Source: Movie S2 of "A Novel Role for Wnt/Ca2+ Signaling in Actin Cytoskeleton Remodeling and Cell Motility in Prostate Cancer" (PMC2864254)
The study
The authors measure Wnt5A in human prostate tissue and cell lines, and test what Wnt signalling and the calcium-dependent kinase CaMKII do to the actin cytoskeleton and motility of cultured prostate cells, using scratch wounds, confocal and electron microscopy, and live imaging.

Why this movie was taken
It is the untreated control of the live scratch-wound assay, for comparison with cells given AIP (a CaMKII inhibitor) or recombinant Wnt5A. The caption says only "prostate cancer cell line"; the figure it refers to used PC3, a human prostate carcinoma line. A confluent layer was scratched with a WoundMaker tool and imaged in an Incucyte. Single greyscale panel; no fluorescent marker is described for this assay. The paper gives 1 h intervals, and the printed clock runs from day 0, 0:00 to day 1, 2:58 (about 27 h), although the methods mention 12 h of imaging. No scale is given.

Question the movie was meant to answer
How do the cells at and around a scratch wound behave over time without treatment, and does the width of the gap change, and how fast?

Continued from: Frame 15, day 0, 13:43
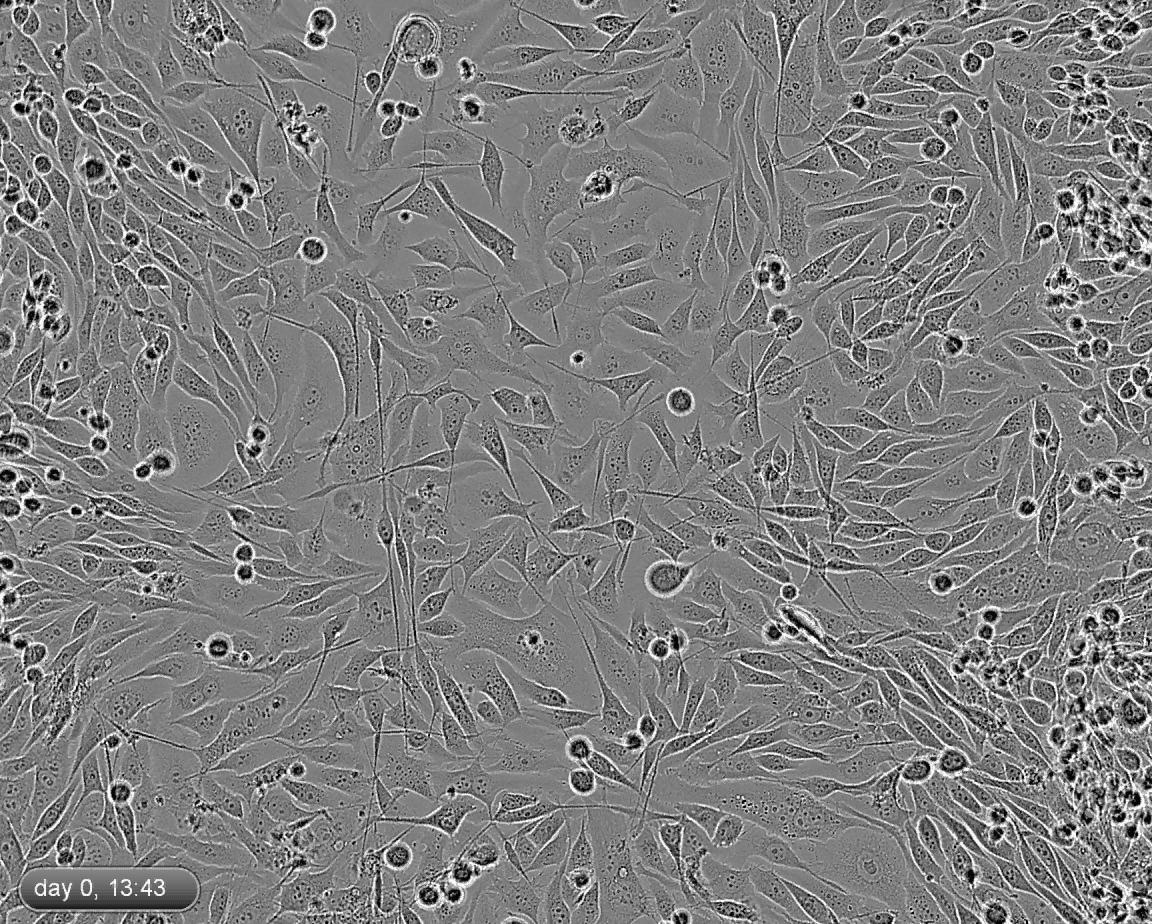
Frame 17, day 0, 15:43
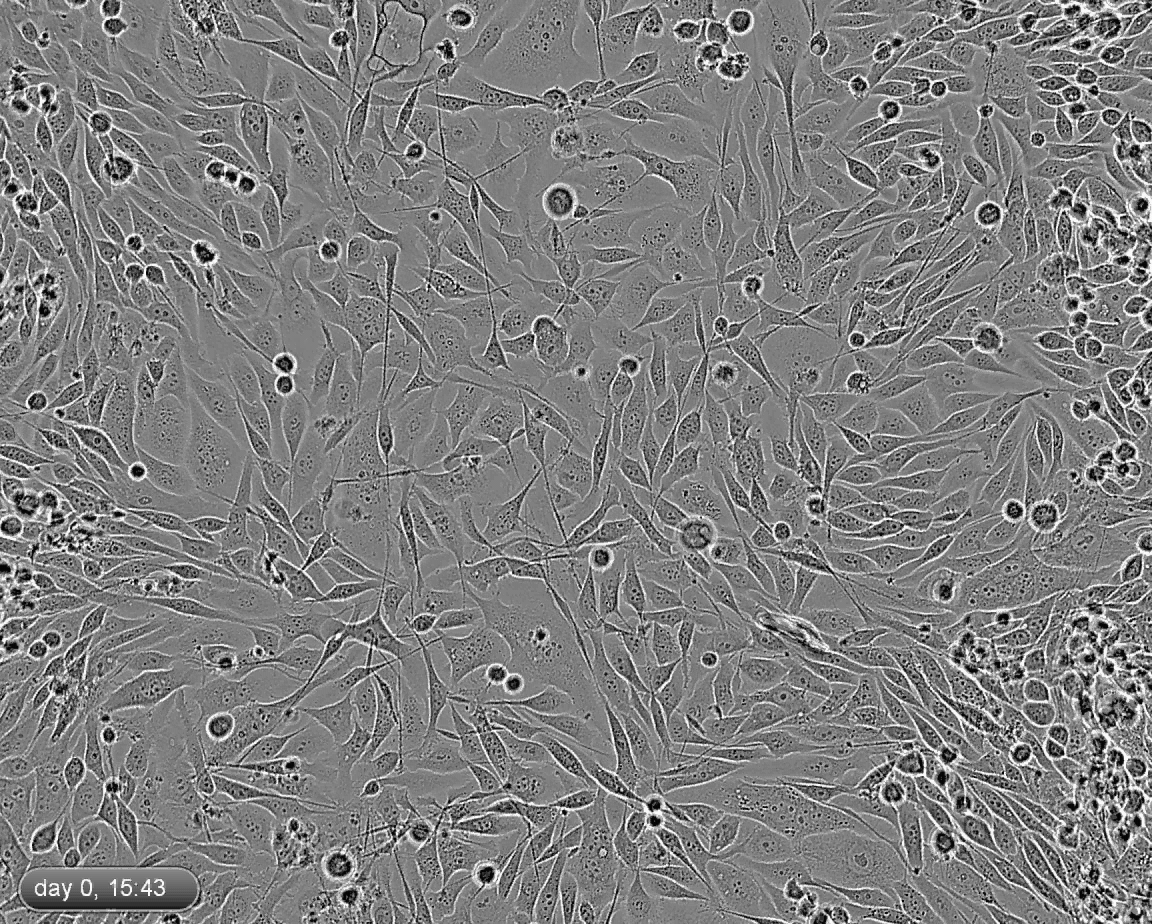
The cells have shifted from crossing the wound to filling it. With no continuous gap left, the assay can no longer report a closure rate; what changes is cell density. The last bare spaces shrink as slender cells pack in side by side, and in the middle of the old wound about half of the oriented outlines lie along its axis. Mutual alignment probably steers them more now than free space, since neighbours limit sideways spreading. The giant cell below stays thin and widely spread, so coverage there still relies on one cell.

Division adds to the infill. Within the joined centre, a sphere becomes small, touching round cells by 14:43, and flattened cells occupy the spot an hour later; below it, another sphere gives a pair by 15:43.

Rounding still has mixed outcomes, and very large cells now take part. At the top, two broad flat cells are spheres by 14:43 and a cluster of about five smaller round bodies by 15:43, two of them heavily blebbed, so division and damage are hard to separate. One large sphere near the centre seems only to shift among its neighbours without dividing, suggesting weak attachment or mitotic delay. In the upper bridge, a very large cell has newly rounded up, leaving thin cover around it.

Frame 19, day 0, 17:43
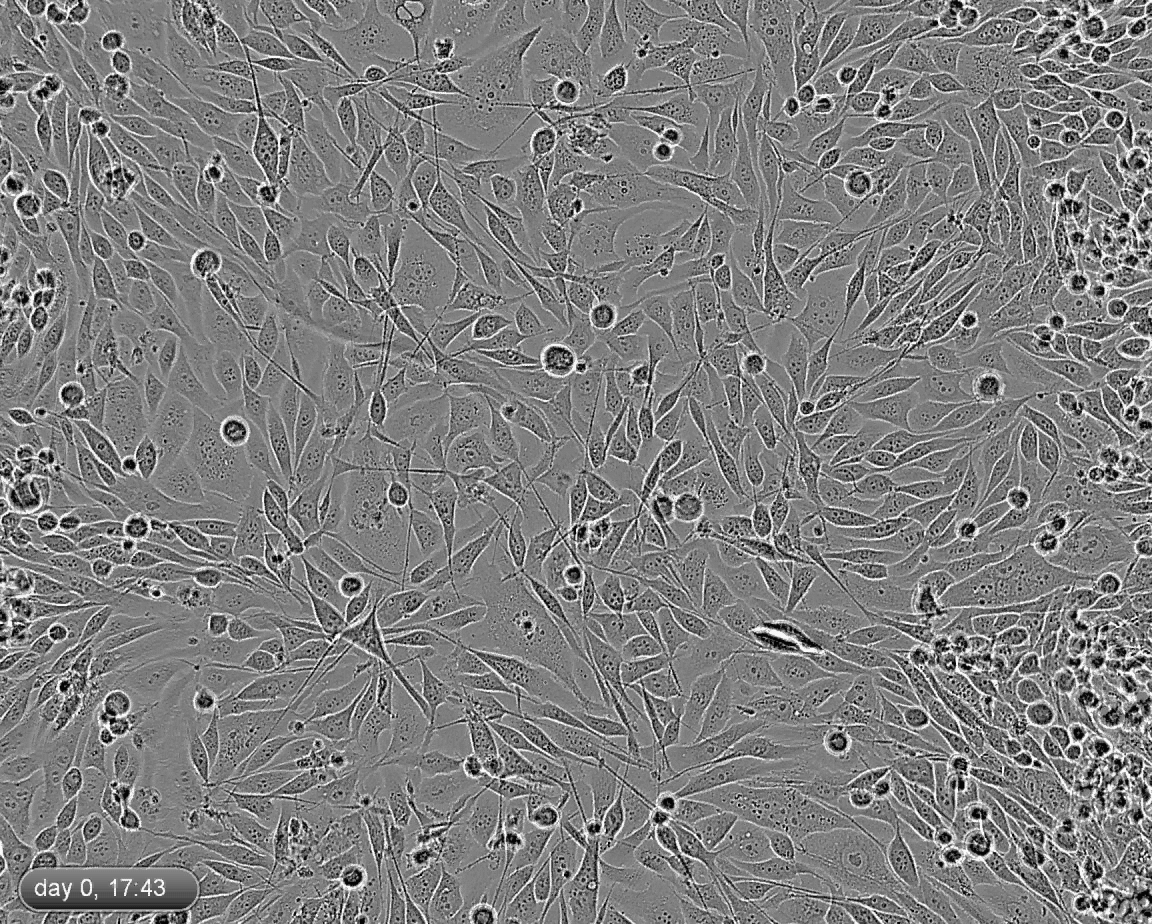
The joined cells keep turning over and repacking, with no front left to advance. Slender cells fill more of the small spaces across the old wound, while the giant cell stays spread, so coverage changes little as density rises modestly.

Division is again well supported. Behind the former right front, a sphere still single at 16:43 is two touching smaller cells by 17:43, and beside the giant cell an earlier round pair is gone within an hour, probably respread as daughters. The large central sphere I thought was only shifting is now two touching round cells, so it was probably in a delayed mitosis of about four hours rather than weakly attached. Farther up the old wound, another large flat cell has drawn in and is a sphere by 16:43. Other cells have newly rounded in the centre and at lower right.

Loss runs alongside. A rounded cell at the right shrivels into a dark, ragged body, suggesting death. The cluster at the top is gone by 16:43, with broad, granular flat cells and a little debris in its place, so some of its members probably respread. The upper-bridge sphere is also gone by then, leaving small dark fragments among flat cells; death looks likelier than division, but is not proven.

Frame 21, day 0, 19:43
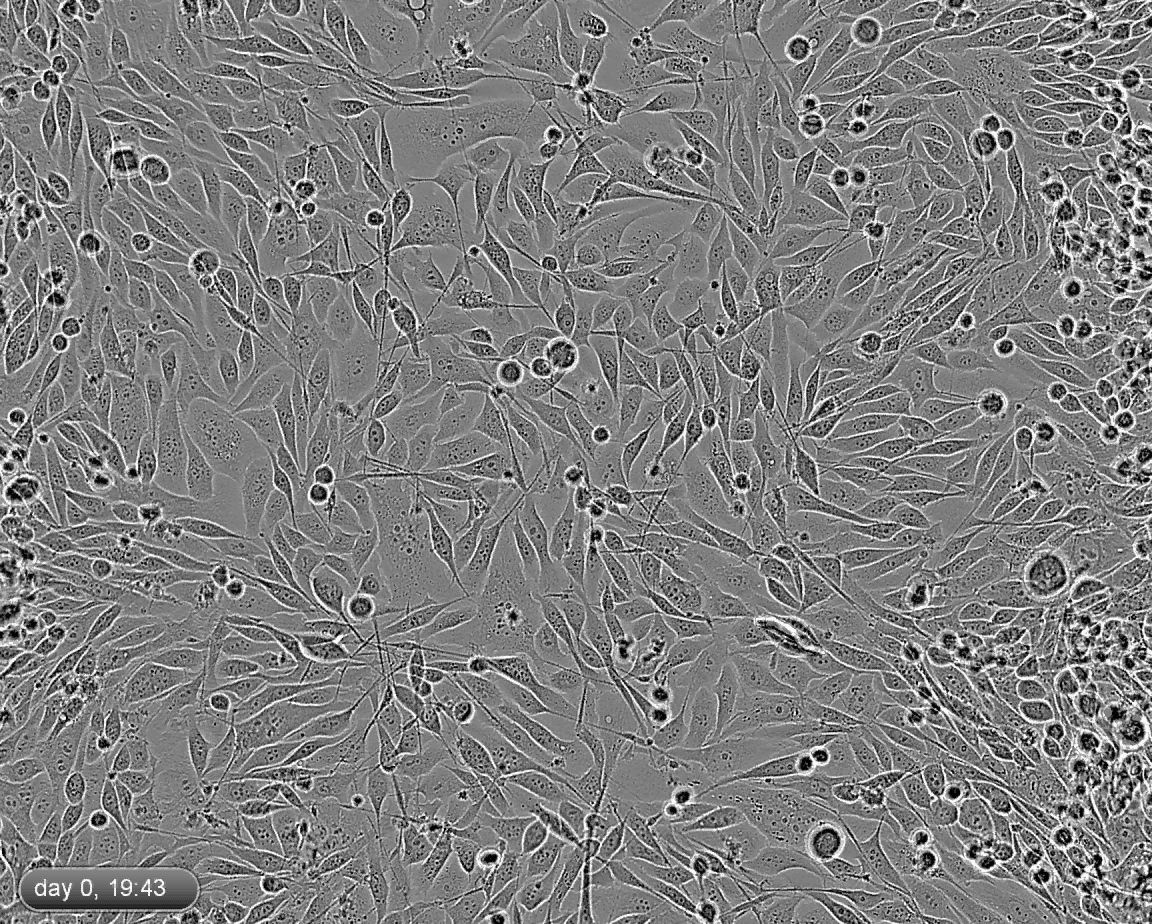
The joined cells keep exchanging cover for numbers, and unusually large cells behind the former right front now take part. A thin giant cell at the lower right, with one prominent nucleus, rounds into a big sphere by 18:43. Higher up, where very broad cells lay, a large blebbed body appears at 18:43 and is a smooth, even larger sphere an hour later. Both probably gathered cortical actomyosin and released adhesions to enter mitosis, perhaps as polyploid cells, but neither has divided, and early death remains possible. Smaller cells and a broad neighbour that stays flat cover much of the upper ground within an hour, so a large withdrawal is quickly covered.

Ordinary division continues: between these sites, a sphere is replaced by two small touching cells. The pair formed by the delayed central sphere also gives way, mostly to flat cells.

The other large sphere, farther up the old wound, has stayed single for three hours since it rounded, with smaller round cells beside it by 19:43. Mitotic delay, arrest and poor attachment all fit. Elsewhere repacking is modest, and small spaces remain between slender cells.

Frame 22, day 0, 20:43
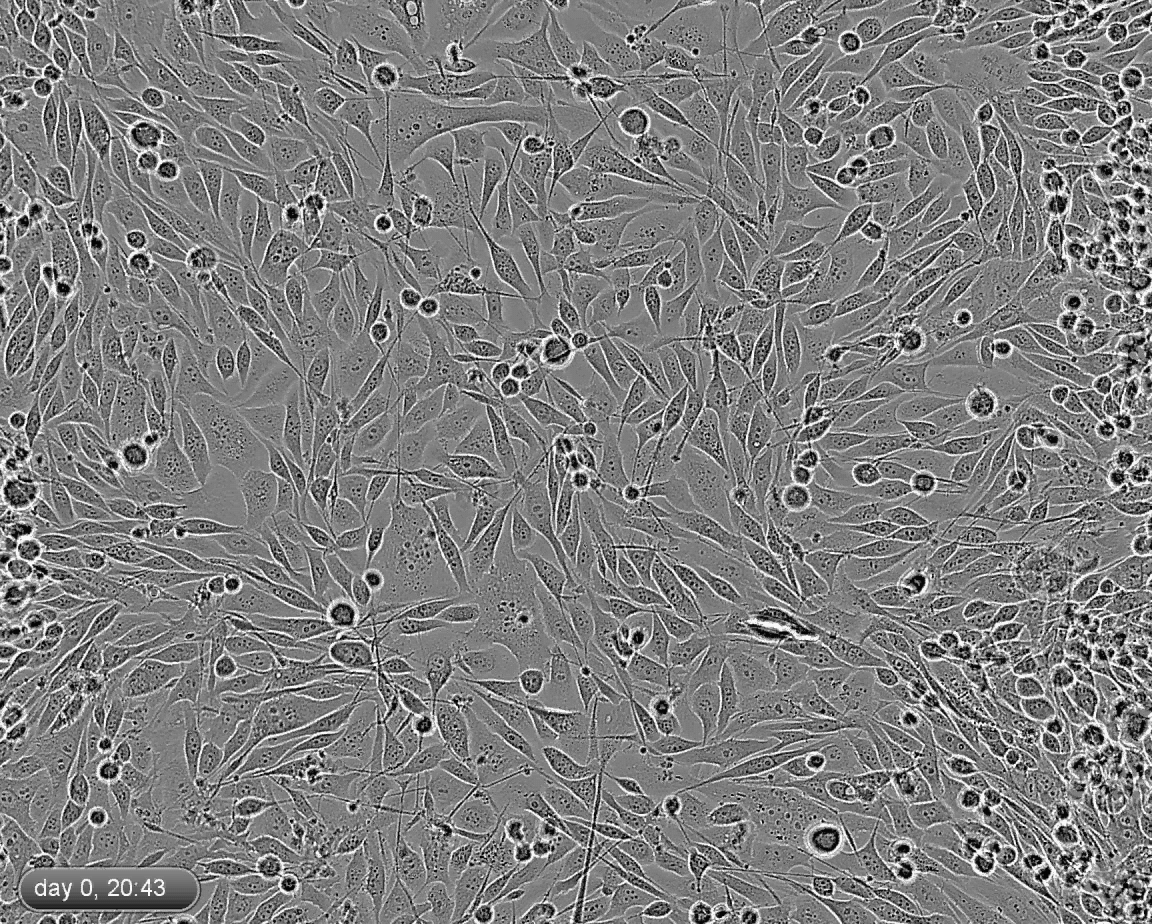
The joined cells keep turning over, and the two giant spheres now part ways. Behind the former right front, the larger one loses its bright halo and becomes a broad, mottled, low-contrast disc. That means it is no longer a tall, smooth cell, and with no daughters visible, swelling and lysis seems likelier than division, though failed mitosis with respreading is possible. The lower giant sphere stays smooth and undivided two hours after it was first seen rounded, so mitotic delay or arrest remains plausible there.

Ordinary-sized cells fare better. In the centre, the sphere beside the persistent large one is replaced by touching smaller cells, and at the upper left one of two spheres appears to have become a pair. A round pair left of centre is gone, probably respread. Several cells behind the former right front and in the upper bridge have newly rounded, while the large central sphere remains single.

Flat neighbours keep the old wound covered with little net change, so rounding barely opens it now.

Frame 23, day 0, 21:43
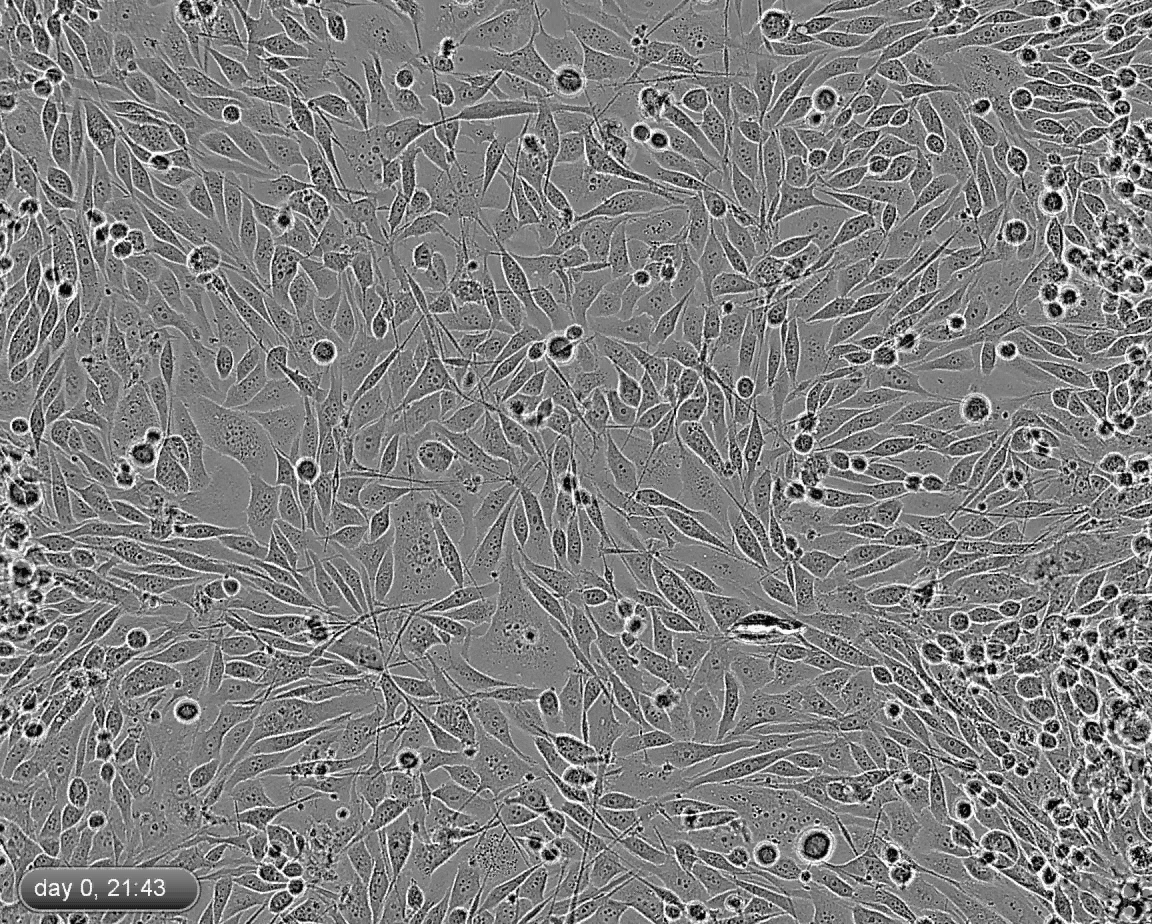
The joined cells are still dividing, and this hour gives the clearest burst yet. Behind the former right front, three neighbouring single spheres each become a touching pair of smaller cells, as does the sphere in the upper bridge. The three right-hand pairs lie nearly parallel to the slender cells around them. In other cultured cells, retraction fibres left by the interphase shape can orient the mitotic spindle (PMC4910015). If that happens here, division would add daughters along existing alignment rather than toward any former gap.

The lower giant sphere and the single sphere farther back at the right stay undivided, so delay or arrest remains possible in both. Where the larger giant became a mottled disc, only a shrinking clump of granular material remains. It lies over a flat neighbour with a prominent nucleus, which was already there before the giant rounded. No respread giant or daughters can be seen, so lysis is now the better reading.

Nearby, a rounded cell turns spiky and ragged, probably dying. New rounding continues elsewhere, but flat neighbours keep the wound covered.

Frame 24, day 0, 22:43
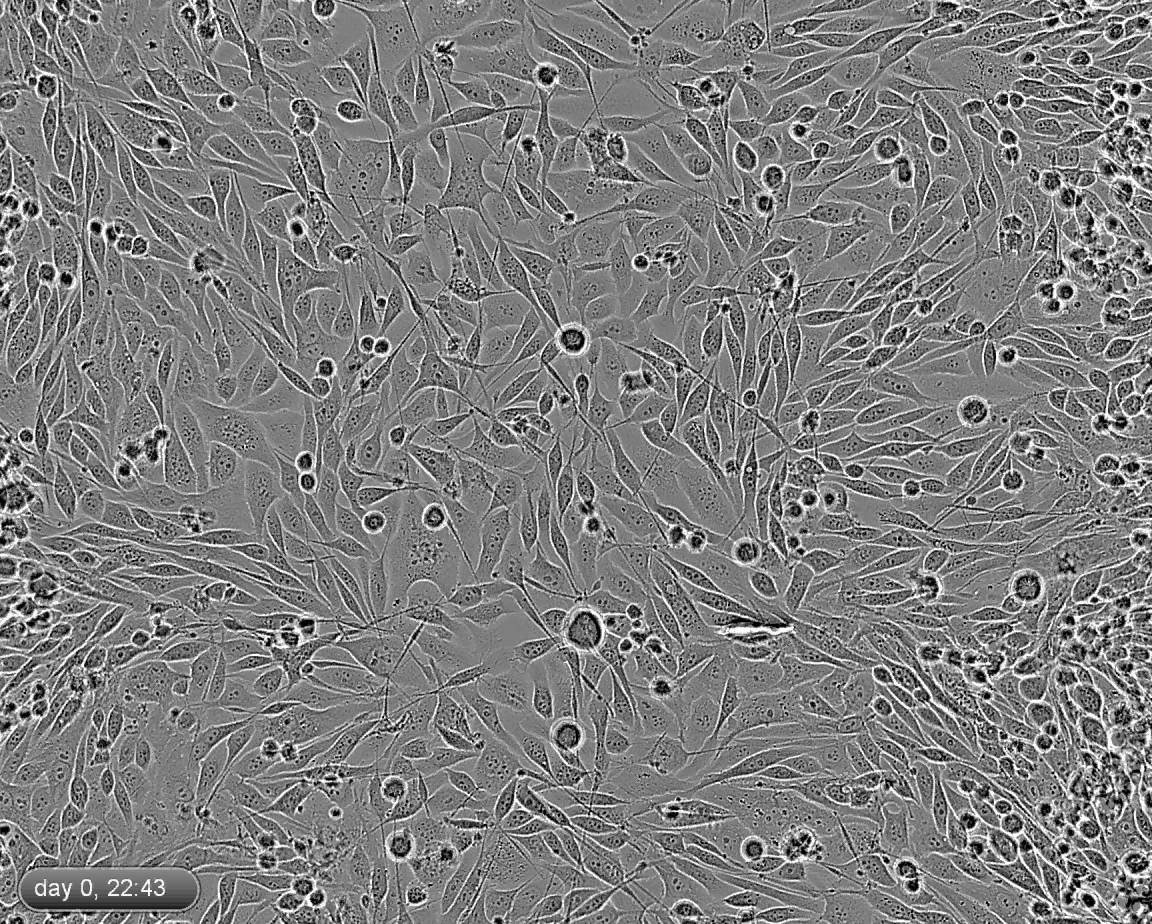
The joined cells lose their most vulnerable cover: the giant cell that had kept much of the lower old wound covered appears to round up. Where its thin sheet lay there is now a very large sphere to one side and smooth, apparently bare ground beside it. My claim that rounding barely opens the wound therefore holds for ordinary cells, but not for this one. Mitotic entry is likely, perhaps polyploid, though detachment is possible.

The lower-right giant sphere turns granular and heavily blebbed, so my mitotic delay or arrest probably ended in death rather than division. Another large sphere has newly rounded beside the earlier mottled disc. The central and far-right spheres remain undivided.

Ordinary divisions proceed normally. Left of centre, a sphere becomes a touching pair, while daughters in two of the three right-hand pairs begin to elongate along their neighbours' axis; the third pair stays round.

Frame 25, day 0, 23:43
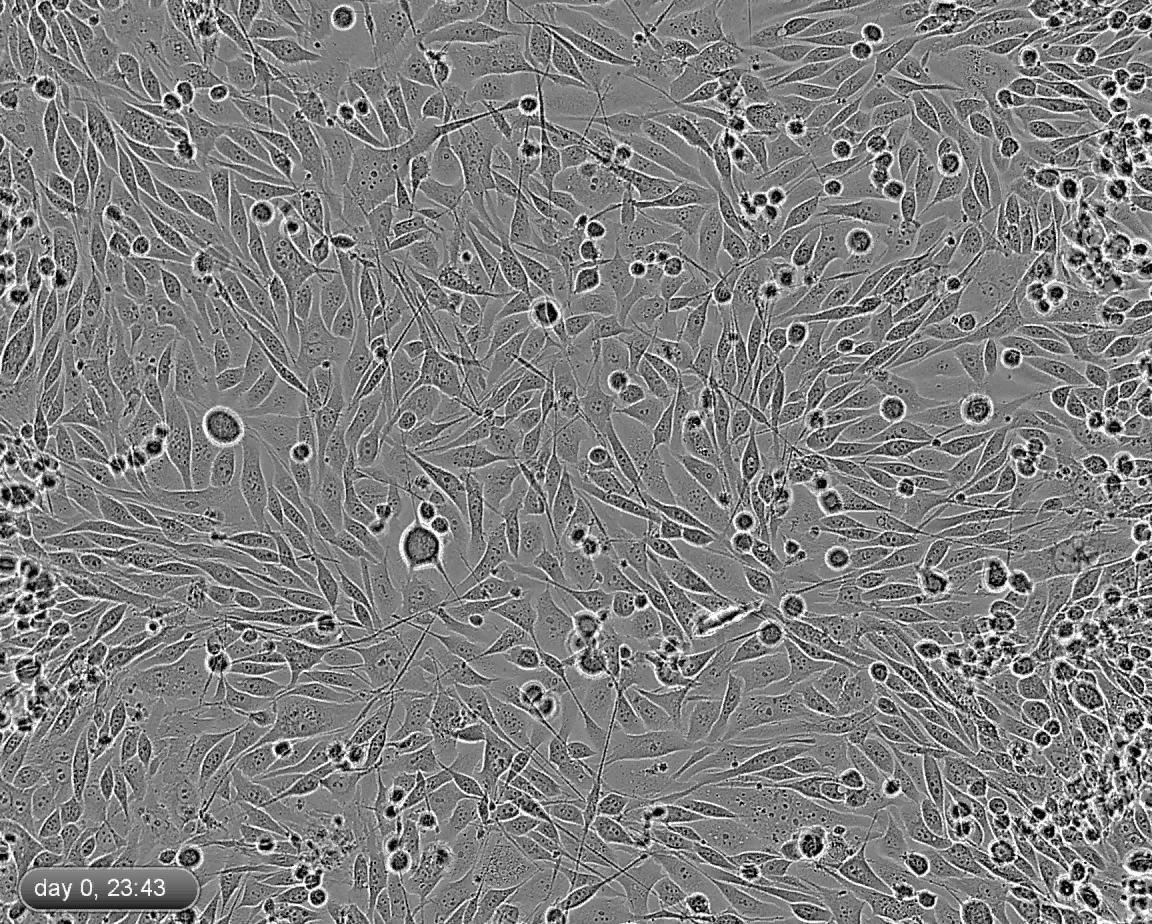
The giant cells now show that some can apparently divide. Where the very large sphere lay over the lower old wound, two smaller touching cells now sit, so its rounding was probably mitotic rather than detachment. The sphere just below also appears to give a pair, slightly displaced. The central sphere, now seven hours round, has moved a little and has a dark bar across its middle. That could be a chromosome plate or early furrow, which would revive delayed mitosis, but an oblique line already crossed it at 20:43 and 21:43, so an overlying cell process is equally possible.

Rounding continues in other very large flat cells. One behind the former left front is now a big sphere, and one at the edge of the lower old wound has drawn in, still tethered by tapering processes, probably retraction fibres. Their withdrawal exposes local ground.

Behind the former right front, the large sphere beside the mottled disc's remains becomes an apposed pair. The blebbed giant shrinks to a compact dark body, consistent with death, while the far-right sphere stays undivided.

